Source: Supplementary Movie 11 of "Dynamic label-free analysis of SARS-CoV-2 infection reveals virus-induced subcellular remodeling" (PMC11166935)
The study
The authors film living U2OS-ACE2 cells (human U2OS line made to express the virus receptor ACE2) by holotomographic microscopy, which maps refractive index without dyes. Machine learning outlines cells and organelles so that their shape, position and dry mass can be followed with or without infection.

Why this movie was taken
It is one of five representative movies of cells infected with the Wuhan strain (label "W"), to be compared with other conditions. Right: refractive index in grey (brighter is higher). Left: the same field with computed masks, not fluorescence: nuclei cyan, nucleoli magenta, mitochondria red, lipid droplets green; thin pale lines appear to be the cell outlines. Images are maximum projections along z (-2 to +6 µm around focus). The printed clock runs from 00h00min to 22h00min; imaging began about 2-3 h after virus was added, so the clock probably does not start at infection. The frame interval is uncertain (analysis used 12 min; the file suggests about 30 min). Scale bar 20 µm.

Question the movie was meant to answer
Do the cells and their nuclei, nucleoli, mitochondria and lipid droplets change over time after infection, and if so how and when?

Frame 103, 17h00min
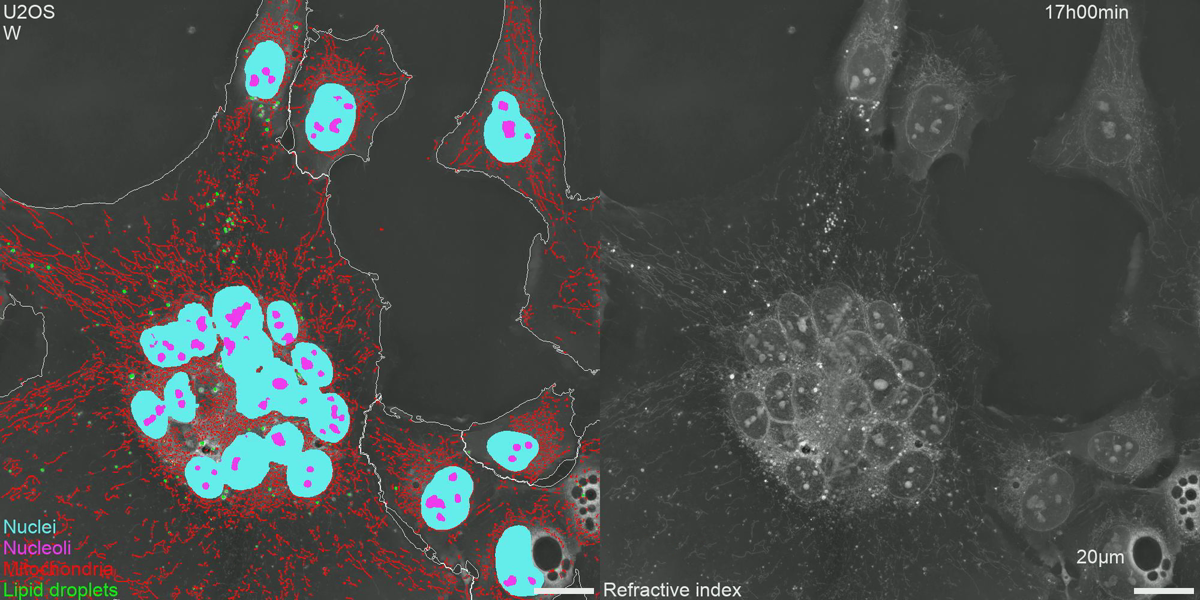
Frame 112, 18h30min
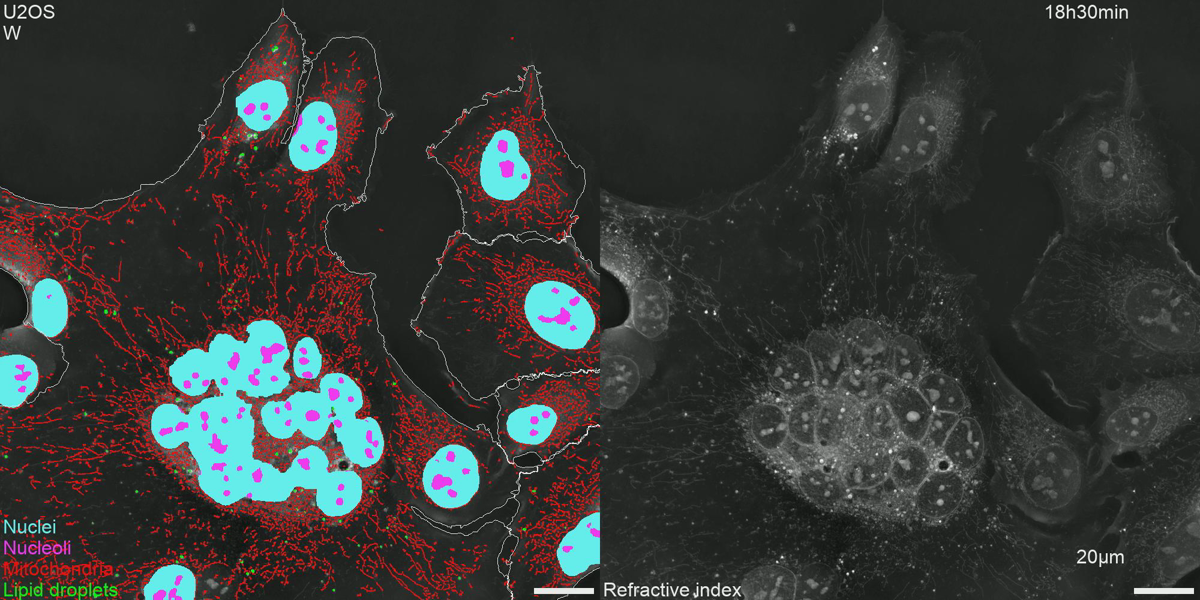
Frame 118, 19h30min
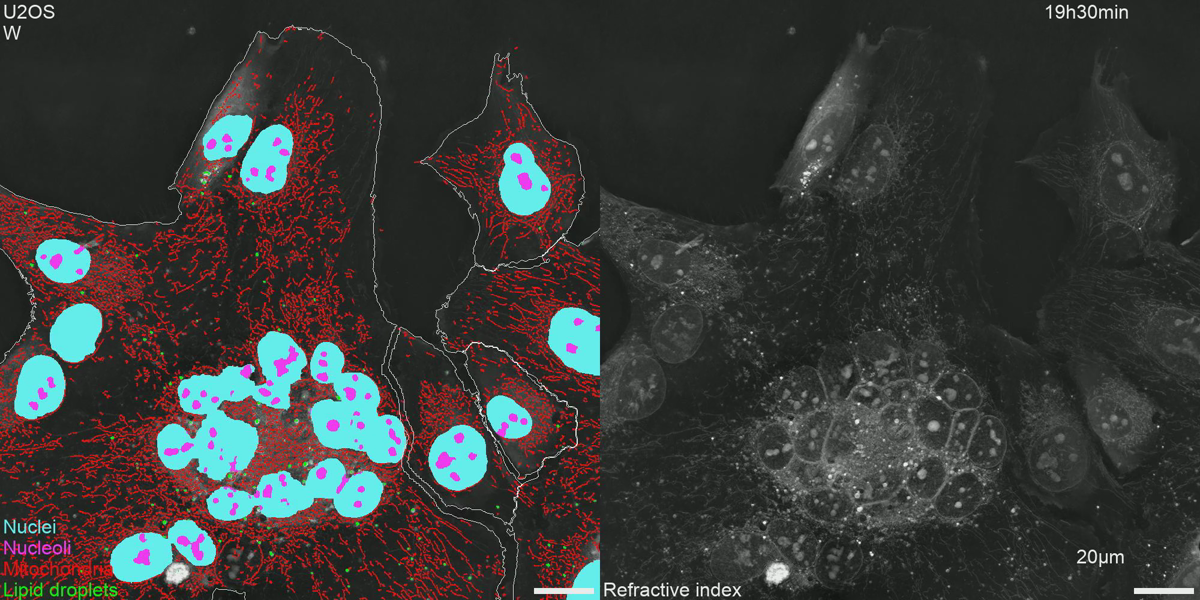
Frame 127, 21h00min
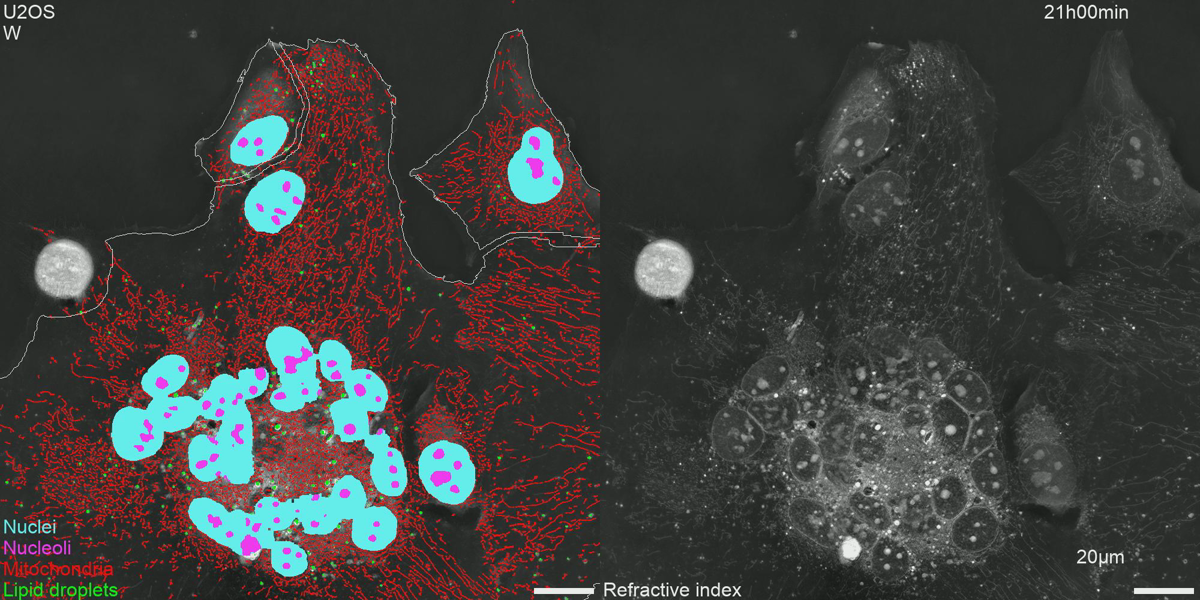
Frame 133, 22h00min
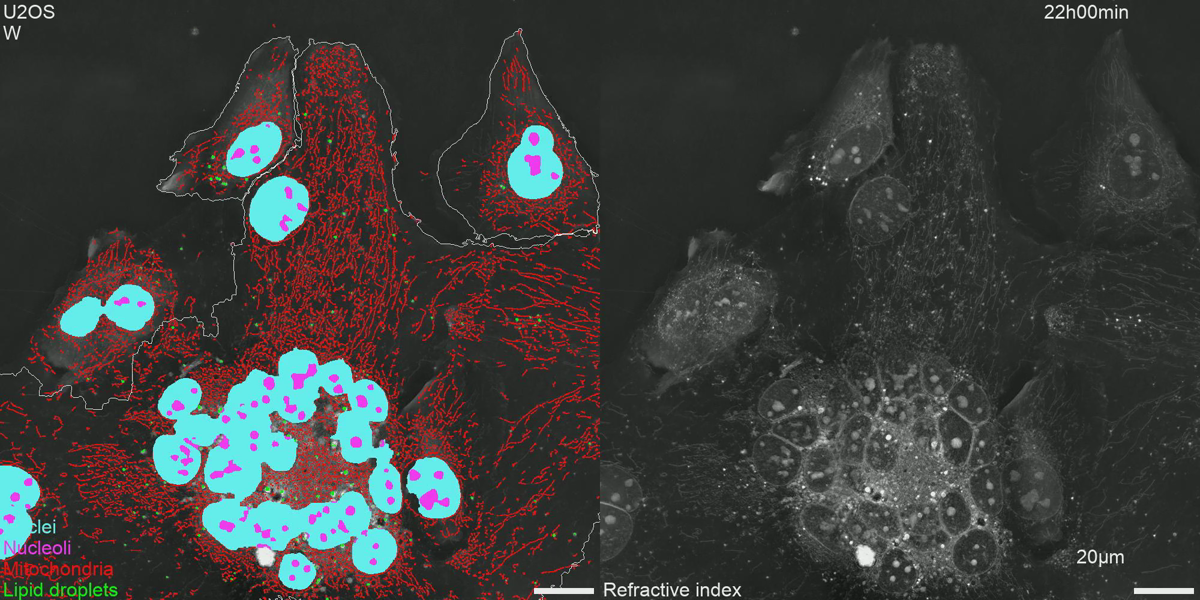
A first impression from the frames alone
A dense granular hub, read as packed punctate mitochondria, forms inside the ring. Seen: the centre has granular, high refractive index and is filled with dot-like mitochondrial mask, unlike the long threads in the outer cytoplasm. It appears only after many nuclei have gathered. Established: infected cells build perinuclear double-membrane replication vesicles, and pooled centrosomes gather Golgi. Inference: the hub could be a shared replication or secretory centre rather than true mitochondria. The notes say virus-free Syncytin-1 syncytia have a less pronounced dense centre, so part of it may be viral.

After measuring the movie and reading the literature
Dense granular centre in virus-fused cells
In one film of infected, fused cells a dense grainy patch of cytoplasm is enclosed by clustered nuclei; virus-free fused cells have similarly dense cytoplasm between nuclei, so the patch is mostly a result of fusion, and only its unusually sharp outer edge (one of three infected films) stands out.

What the hub contains and why it forms could not be tested here: this cell carries no stain, and no syncytia were matched for nuclear number.

What is seen: when infected cells fuse, their nuclei gather and enclose grainy, dense cytoplasm, obvious without masks. Relative to nucleoplasm it reads 1.58-2.16 in frames 97-133, against group medians of 0.70-1.00 around single cells. It is measurable from frame 70 and visible by 76-88, so it does not start at frame 91; its growth is uneven.

The mitochondrial mask is poor evidence. It covers 0.40-0.50 of the hub while index rises, as much or more around ordinary nuclei, and it marks cell-free debris. Its objects are barely shorter in the hub than outside. Mitochondria may still be present; the mask cannot tell.

Is the hub viral? In 3 of 3 virus-free Syncytin-1 movies the cytoplasm between nuclei is granular at 1.26-1.91. Late movie 11 values go higher, but in the deepest pixels the ranges overlap. Density between nuclei is therefore mostly what fusion gives. What stands out is the edge: outside the cluster, index falls to 0.22-0.40, a hub-to-surround ratio of 5.1-7.8 against 1.2-2.4 with Syncytin-1. But the other two Wuhan movies give 1.4-2.7. A sharp edge in 1 of 3 infected and 0 of 3 virus-free movies is not a sign of infection; size, age or spreading may explain it.

The source paper is the nearest known work. It describes nuclear clustering, droplets growing there and mitochondria leaving, without mentioning a hub in the passages read. Its Supplementary Figure 8 nevertheless pictures one infected syncytium with a bright granular centre ringed by nuclei. NSP3 fills this centre and also the outer rim; dsRNA is strongest outside the ring. Viral membrane is plausibly part of such hubs, but a single shared replication centre is not supported. The authors also say Golgi and double-membrane vesicles are not detected by this method.

Best account, about 60% and inferred: pooled perinuclear cytoplasm between gathered nuclei. That the ring separates an NSP3-positive, dsRNA-poor interior from RNA-rich zones outside rests on one fixed image judged by eye; I give it 10%. Another paper I opened separates assembly sites from replication organelles in Vero cells. Interest is low: the structure is real, ordinary in kind and already pictured, with stains, in the paper.

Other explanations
1. Shared viral replication centre (about 0.15 as main content). For: NSP3 in the hub of one syncytium in Supp. Fig. 8; NSP3 in granular cytoplasm between droplets in Fig. 5. Against: dsRNA stronger outside the ring than in the hub (same one syncytium, by eye); the authors say double-membrane vesicles are not detected by this method; comparable density without virus in 3 of 3 movies.
2. Packed true mitochondria (about 0.15 as main content). For: the classifier says so, and the paper notes normal perinuclear crowding and scored its mask as good. Against: mask on cell-free debris (178 and 42 px in two small boxes; 40 px in a far larger empty area); mask fraction flat while index rises; the text says mitochondria leave the zone, and EM found none around large droplets. Mask dots cannot settle it.
3. Golgi/centrosome secretory or assembly hub (about 0.10 as main content). For: geometry and radial filaments. Against: no marker; the authors report Golgi and cytoskeleton are not detected by this method, and 77% of infected syncytia have flat tubulin profiles.
4. Projection or segmentation alone: rejected as sole cause, since the granular area is visible without masks; but missed and stacked nuclei sharpen the ring.

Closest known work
PMC11166935 (source paper, opened) is nearest: same cells and same structure in Supp. Fig. 8, with NSP3 and dsRNA stain; it does not describe or measure the hub. Left as new: only the measured edge contrast (1 of 3 Wuhan movies) and the earlier onset.
PMC10954198 (opened, passages): in infected Vero cells, viral proteins gather at perinuclear Golgi/ERGIC membranes, apart from N-protein layers at replication organelles. Same: perinuclear viral compartments. Differs: no syncytial ring or live index map in the passages read.
PMC8473243 (abstract only): infected cells fragment their Golgi by 6-12 h and use ER for replication; argues against an intact Golgi hub.
PMC8324836 (abstract only): cryo X-ray and FIB/SEM of infected Vero cells; no syncytial hub mentioned.
PMC11143195 (abstract only): nanoscale organisation of replication organelles; not syncytia.
Four searches for syncytial rings or pooled centres gave no direct match among listed hits, a limited search.

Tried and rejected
Mask object size and spacing as a test of fragmentation: hub and periphery nearly the same. Granule autocorrelation: no clear infected/Syncytin-1 difference. Deepest-pixel index profile: infected and virus-free ranges overlap. Just inside the hull edge movie 11 is not denser than the others (0.85-1.65 against 1.23-1.81). Raw grey levels: background drifts. Third debris box: a cell may overlap it. Automatic scale-bar reading failed. Movie 12 frames before 115 were left out of the ratio, since the syncytium had not formed. Hull-based hub areas vary from frame to frame.

